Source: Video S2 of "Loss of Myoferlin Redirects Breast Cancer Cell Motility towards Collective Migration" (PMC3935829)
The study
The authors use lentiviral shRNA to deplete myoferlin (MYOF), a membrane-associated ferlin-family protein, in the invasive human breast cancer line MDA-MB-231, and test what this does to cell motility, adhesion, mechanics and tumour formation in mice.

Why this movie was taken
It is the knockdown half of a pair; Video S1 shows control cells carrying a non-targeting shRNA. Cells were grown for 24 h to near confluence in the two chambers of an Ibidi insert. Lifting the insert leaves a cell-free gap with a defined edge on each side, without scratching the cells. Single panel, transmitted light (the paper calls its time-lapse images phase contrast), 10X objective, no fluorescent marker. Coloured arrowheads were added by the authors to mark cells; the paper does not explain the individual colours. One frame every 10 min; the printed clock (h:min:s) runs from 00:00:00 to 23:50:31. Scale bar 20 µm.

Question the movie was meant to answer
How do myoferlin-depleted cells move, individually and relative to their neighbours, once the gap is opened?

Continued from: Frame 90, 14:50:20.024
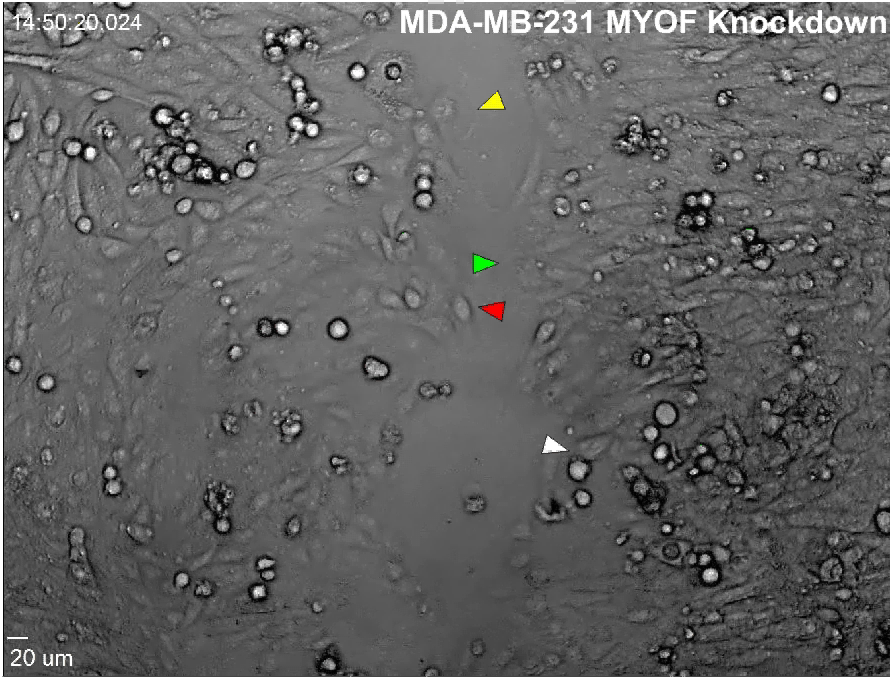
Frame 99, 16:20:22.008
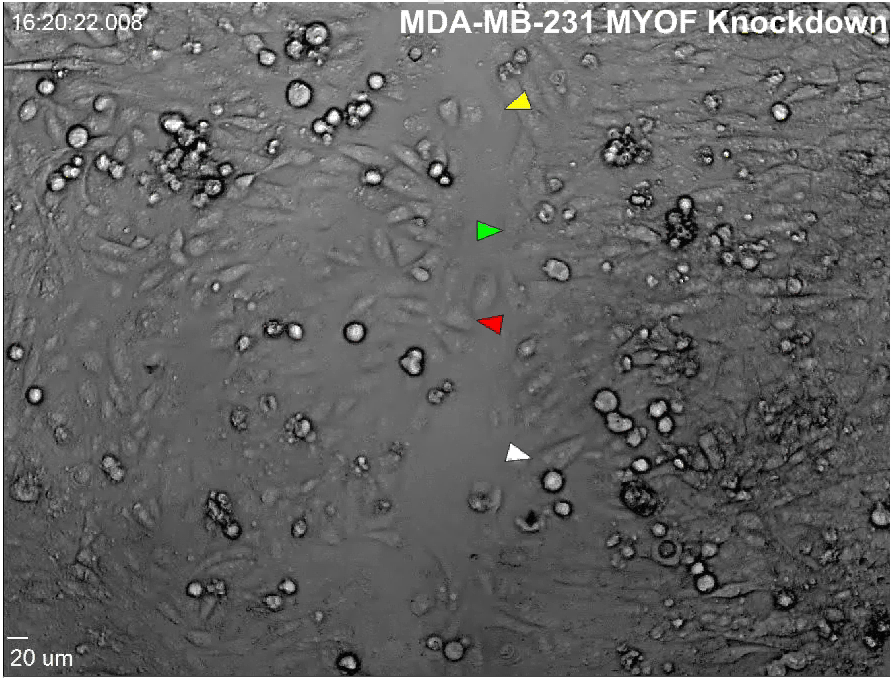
The myoferlin-depleted fronts have all but met mid-strip, and the foremost cells now turn or stop rather than push straight on. The lower left leader gains no ground across the gap; it slides about 15 µm along the strip and flattens. A very flat neighbour already lies ahead of it, in the last space between the fronts, by about 15:00; its nucleus shifts less than 10 µm before the cell thickens into an oval around 16:20. It probably came from the left sheet alongside the leader, so the space was filled by a cell spread too thin to see well. The right-hand cell shifts about 35 µm along its border, backing off slightly. Contact inhibition of locomotion could explain this, though direct contact is not resolved. Where space remains, advance continues: the upper leader gains about 25 µm and the lower right cell, now a gapward-pointing spindle, nearly 40 µm.

On the right, two large neighbouring round cells divide in turn: one is a pair by 15:30, and the other elongates and becomes two by 16:10. Nearer the front, a flat cell rounds up, probably entering mitosis. Behind the left front, a rounded cell that has kept changing its lobes since about 09:30 now shows three. Persistent blebbing explains this better than an abnormal division.

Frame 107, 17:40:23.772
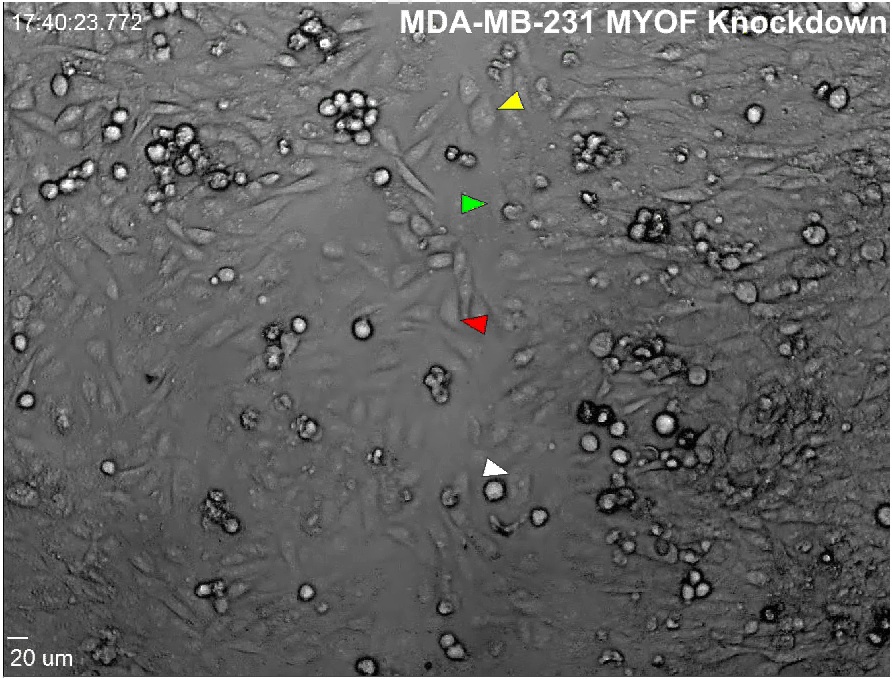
Where the myoferlin-depleted fronts meet, advance has given way to backing off and turning. The lower left leader holds until about 17:10, then retreats roughly 15 µm, while cells beside it, probably including the flat neighbour that had filled the space ahead, stretch parallel to the meeting line. Contact inhibition could repolarise protrusion this way; crowding could too. The upper leader stalls and slips back slightly as its body closes up behind its front. The right-hand cell moves roughly 30 µm, more along its border than across. The lower right cell gains about 20 µm by 16:50, then nearly stops; a round cell beside it is swept gapward, probably carried.

Behind the left leaders, several cells lengthen into spindles arranged almost end to end, consistent with chain-like alignment or tension. The nearby round cells gather into a compact cluster.

The rounded cell on the right divides by 16:30, and its daughters look flatter by 16:50, confirming mitosis. The three-lobed cell merges visually with neighbouring bodies, leaving its fate unresolved.

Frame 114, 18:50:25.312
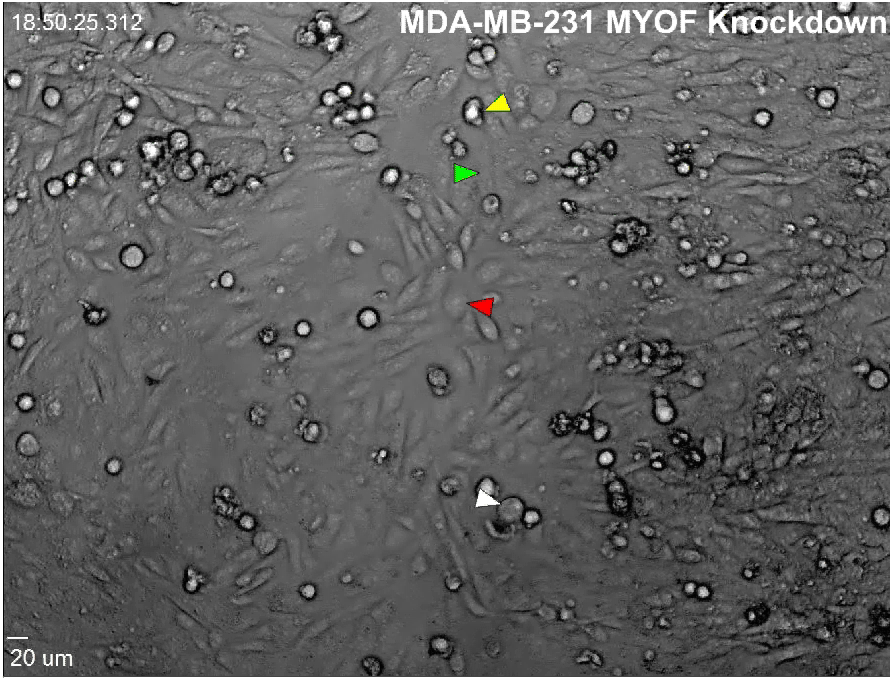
The myoferlin-depleted cells at the meeting line now slide along it rather than across, and two former leaders give up migration to round up. The upper left leader rounds by 18:20 and is bright and elongated by 18:50, while the lower right cell becomes a pale disc by 18:50. Both are probably entering mitosis, in which cells dismantle most adhesions and stiffen their actomyosin cortex, though injury could also round them. The upper leader's front retreats about 15 µm, fitting withdrawal on rounding rather than repulsion.

The lower left leader moves about 20 µm, mostly along the strip, and the right-hand cell about 30 µm, fastest in the last ten minutes.

Between them, the stretched neighbours separate. One probably slips past the lower left leader and lies as a spindle beyond it; a thin strand behind it fades by 18:40. This suggests that contacts can be released and the fronts intermix, arguing against rigid junctions. Right beside the upper leader, a large cell round by 18:00 becomes two by 18:30, probably by division. Other large cells round behind both fronts, probably more mitoses.

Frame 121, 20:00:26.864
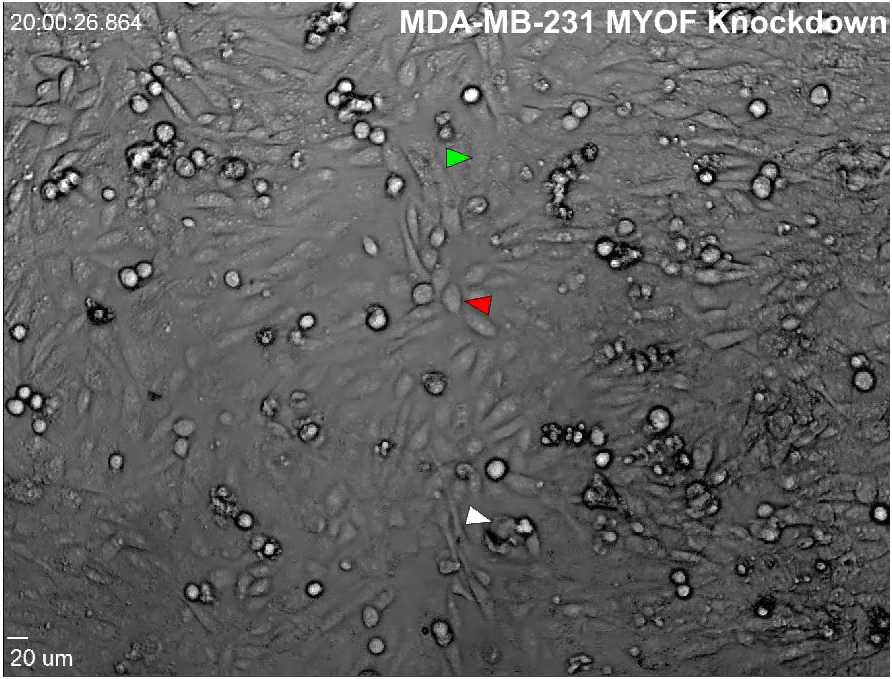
The joined myoferlin-depleted sheets are now mostly holding position and dividing. The lower left leader makes almost no net progress; its flat, faint body closes into a compact oval lying along the meeting line, consistent with lost forward protrusion under contact or crowding. By 20:00 a cell just behind it rounds into a disc, probably entering mitosis. The right-hand cell stays put until about 19:10, then drifts roughly 15–20 µm, mainly along the strip, and spindles remain aligned along the seam.

Proliferation is clearer. A large round cell behind the left front becomes two equal cells by 19:40; two others, one on each side of the seam, are also pairs by 20:00. This supports reading those large rounded cells as mitotic.

The former leaders' divisions remain unconfirmed. The upper left cell, unmarked after 19:00, has a waist by then and stays a two-lobed body until about 19:50, then looks single by 20:00. Cytokinesis may have begun, but whether two daughters overlap or the furrow regressed cannot be told. The lower right cell's disc fades by about 19:20 without visible daughters, so it may have respread or become hidden near the heap.

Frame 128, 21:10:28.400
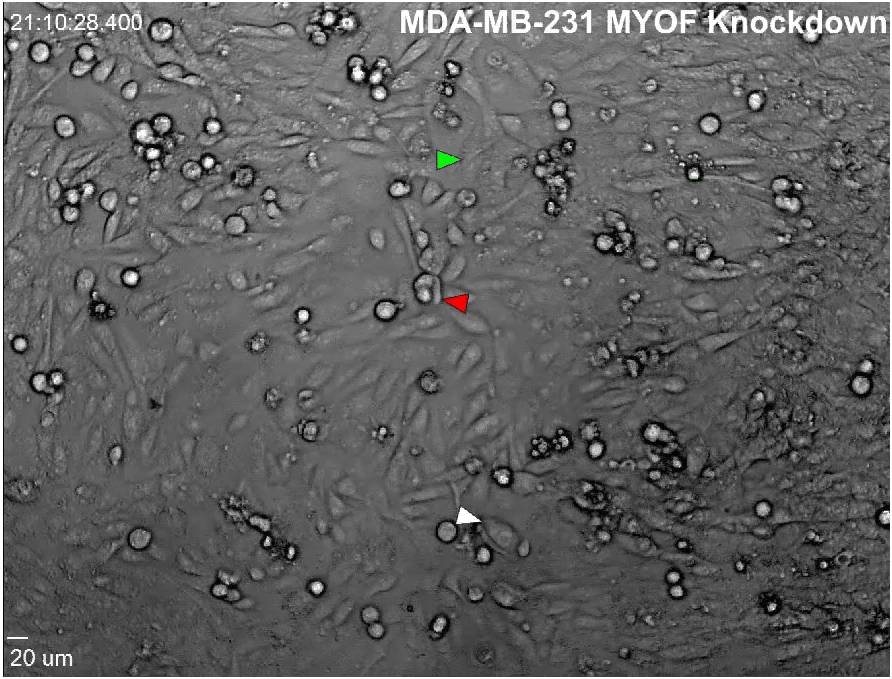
The joined myoferlin-depleted sheets are now mainly rearranging and dividing. The cell that rounded behind the lower left leader becomes two between 20:20 and 20:40, supporting the earlier mitosis reading. By 21:10 the pair overlaps as one lobed body, so complete separation is not certain. The leader narrows into a strip against the pair while its tracked front retreats steadily by about 20 µm. Lost protrusion under crowding or contact inhibition could explain this.

Along the seam, several long spindles give way to shorter ovals and teardrops, probably because myosin shortens cells as trailing adhesions release; the end-to-end alignment was therefore temporary. The right-hand cell creeps only about 10 µm, mostly after 20:40.

As the heap beside the lower right cell shrinks and shifts, a flat, spread cell shows there. This favours the lower right cell having been hidden or respread, but its identity is uncertain. More cells round up behind the left front, probably for mitosis, though one large round cell stays single throughout, so arrest or injury remains possible.

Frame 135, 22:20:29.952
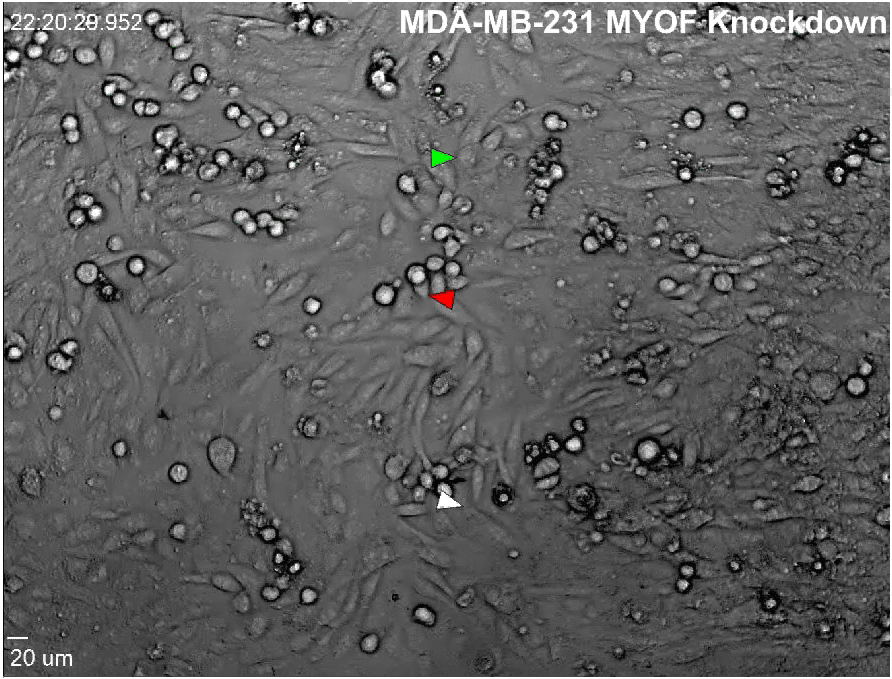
The joined myoferlin-depleted sheets now show more rounding and division than advance. Several seam cells round up around the lower left leader between about 21:40 and 22:20, while the leader is reduced to a wedge and its tracked front retreats another 10–15 µm. Mitotic cortical stiffening and loss of adhesion could explain this, as could crowding. The right-hand cell holds position. The lobed pair behind the leader contracts into one compact body, so its earlier division may have been incomplete.

On the right border, a pale disc becomes two by 21:30, probably by division. Behind the left front, paired and clustered round cells increase markedly, suggesting more mitoses, though drifting loose cells may contribute.

The heap beside the lower right cell shifts roughly 60 µm along the seam between 22:00 and 22:10, too fast for crawling, so its cells were probably swept passively. The lower right cell's tracked front creeps about 25 µm, though its outline is faint. Just above it, flat cells re-elongate along the seam, so alignment recurs as contacts and adhesions remodel.

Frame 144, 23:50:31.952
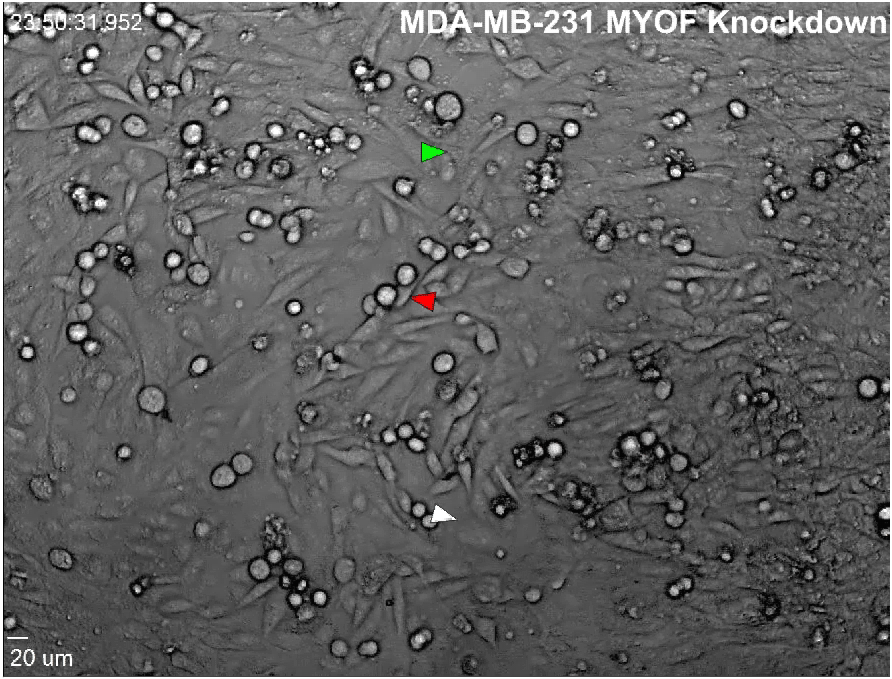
The myoferlin-depleted sheets end the movie joined but still remodelling, with little net advance. The lower left leader's tracked front retreats steadily by about 20 µm beside round cells, while flat spindles lie obliquely along the seam, fitting crowding or contact inhibition. The right-hand cell holds until about 23:00, then creeps roughly 10 µm across; the lower right cell moves a similar distance, mostly along the strip.

Division continues behind the left front. Two large cells, round by 22:40 and 22:50, become pairs by 23:40–23:50. Nearby spindles shorten into ovals and discs joined by thin strands, suggesting myosin-driven shortening or mitotic rounding with adhesions still attached. Low on the seam, separate spindles border smooth areas, so contact may be loose, though very thin cells could fill these.

Overall, marked cells advanced mainly with neighbours in contact, then turned, slipped past or rounded after meeting. This supports coordinated migration with remodelling contacts; attributing it to myoferlin loss requires the control movie.

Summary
Releasing the edge gave myoferlin-depleted cells free space to enter. Rac/Arp2/3-driven lamellae, integrin adhesion and myosin contraction probably power this, though none is visible here. For about 20 min the borders mostly held while heaped cells contracted, with the first thin lamella out by 00:20. By 01:10 thin border cells were spreading into the gap, and by 02:40 their bodies followed. The marked cells advanced at uneven speeds, with pauses and bursts. The lower left leader, slow at first, took the lead by 04:30 and reached about 30 µm/h around 07:50, with elongated followers behind it. By 11:30 it headed a chain with a stretched tail, which shortened by about 12:00. The marked fronts nearly met by 14:50, and a very flat cell filled the remaining space from about 15:00. After about 16:20, foremost cells stopped, backed off or turned along the seam. At least one neighbour probably slipped past the leader by 18:50. From then to 23:50 the largely joined layer rearranged, with many cells rounding and several dividing, and little net advance.

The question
Individually, marked myoferlin-depleted cells move in bursts and pauses, and leadership can change. Relative to neighbours, they advance mainly in contact: 04:30 shows a leader with a blunt tongue of followers, 11:30 a chain behind its stretched tail, and no marked cell clearly breaks away before the fronts meet. The control movie looks different: at 06:00–09:40, 10–16 separate, moving bodies lie in or beside its gap at any sampled time, against 0–2 here, where most isolated bodies are stationary. This supports a shift toward coordinated migration, and fits the raised E-cadherin reported in depleted cells (PMC3384637). It does not prove firm junctions: tail tension can come from slow rear release, and fading strands and slipping past by 18:50 argue for releasable contacts. Each condition is one field, and the control began less crowded, so density could contribute. Replicates at matched density, tracked for directionality and neighbour distance, and a rescue would settle it.

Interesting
1. Turning at contact. After 16:20, leaders stall, retreat or slide along the seam, which could be contact inhibition of locomotion. The turning is clear, but crowding could also cause it. Testing: sparse two-cell collisions in control and depleted cells, with Rac and membrane reporters.

2. Unresolved divisions. The former upper leader stayed two-lobed from 19:00 to about 19:50 and then looked single, and a pair behind the lower leader became one compact body by 22:20. Cytokinesis may fail, but overlap could mimic this, so confidence is low; many other cells divided normally. Two other lobed cells are poorer candidates: one shrank and blebbed from 12:20, probably dying, and one kept changing its lobes for hours. Testing: histone and membrane reporters, a death marker, counts of binucleate cells, control and rescue.

3. Contracting heaps. Border heaps drew together by 00:20 and some rounded cells later respread, so mutual hold and tension may exceed their grip on the substrate. Compaction is clear, its cause uncertain. Testing: myosin inhibition, traction microscopy and a viability dye.

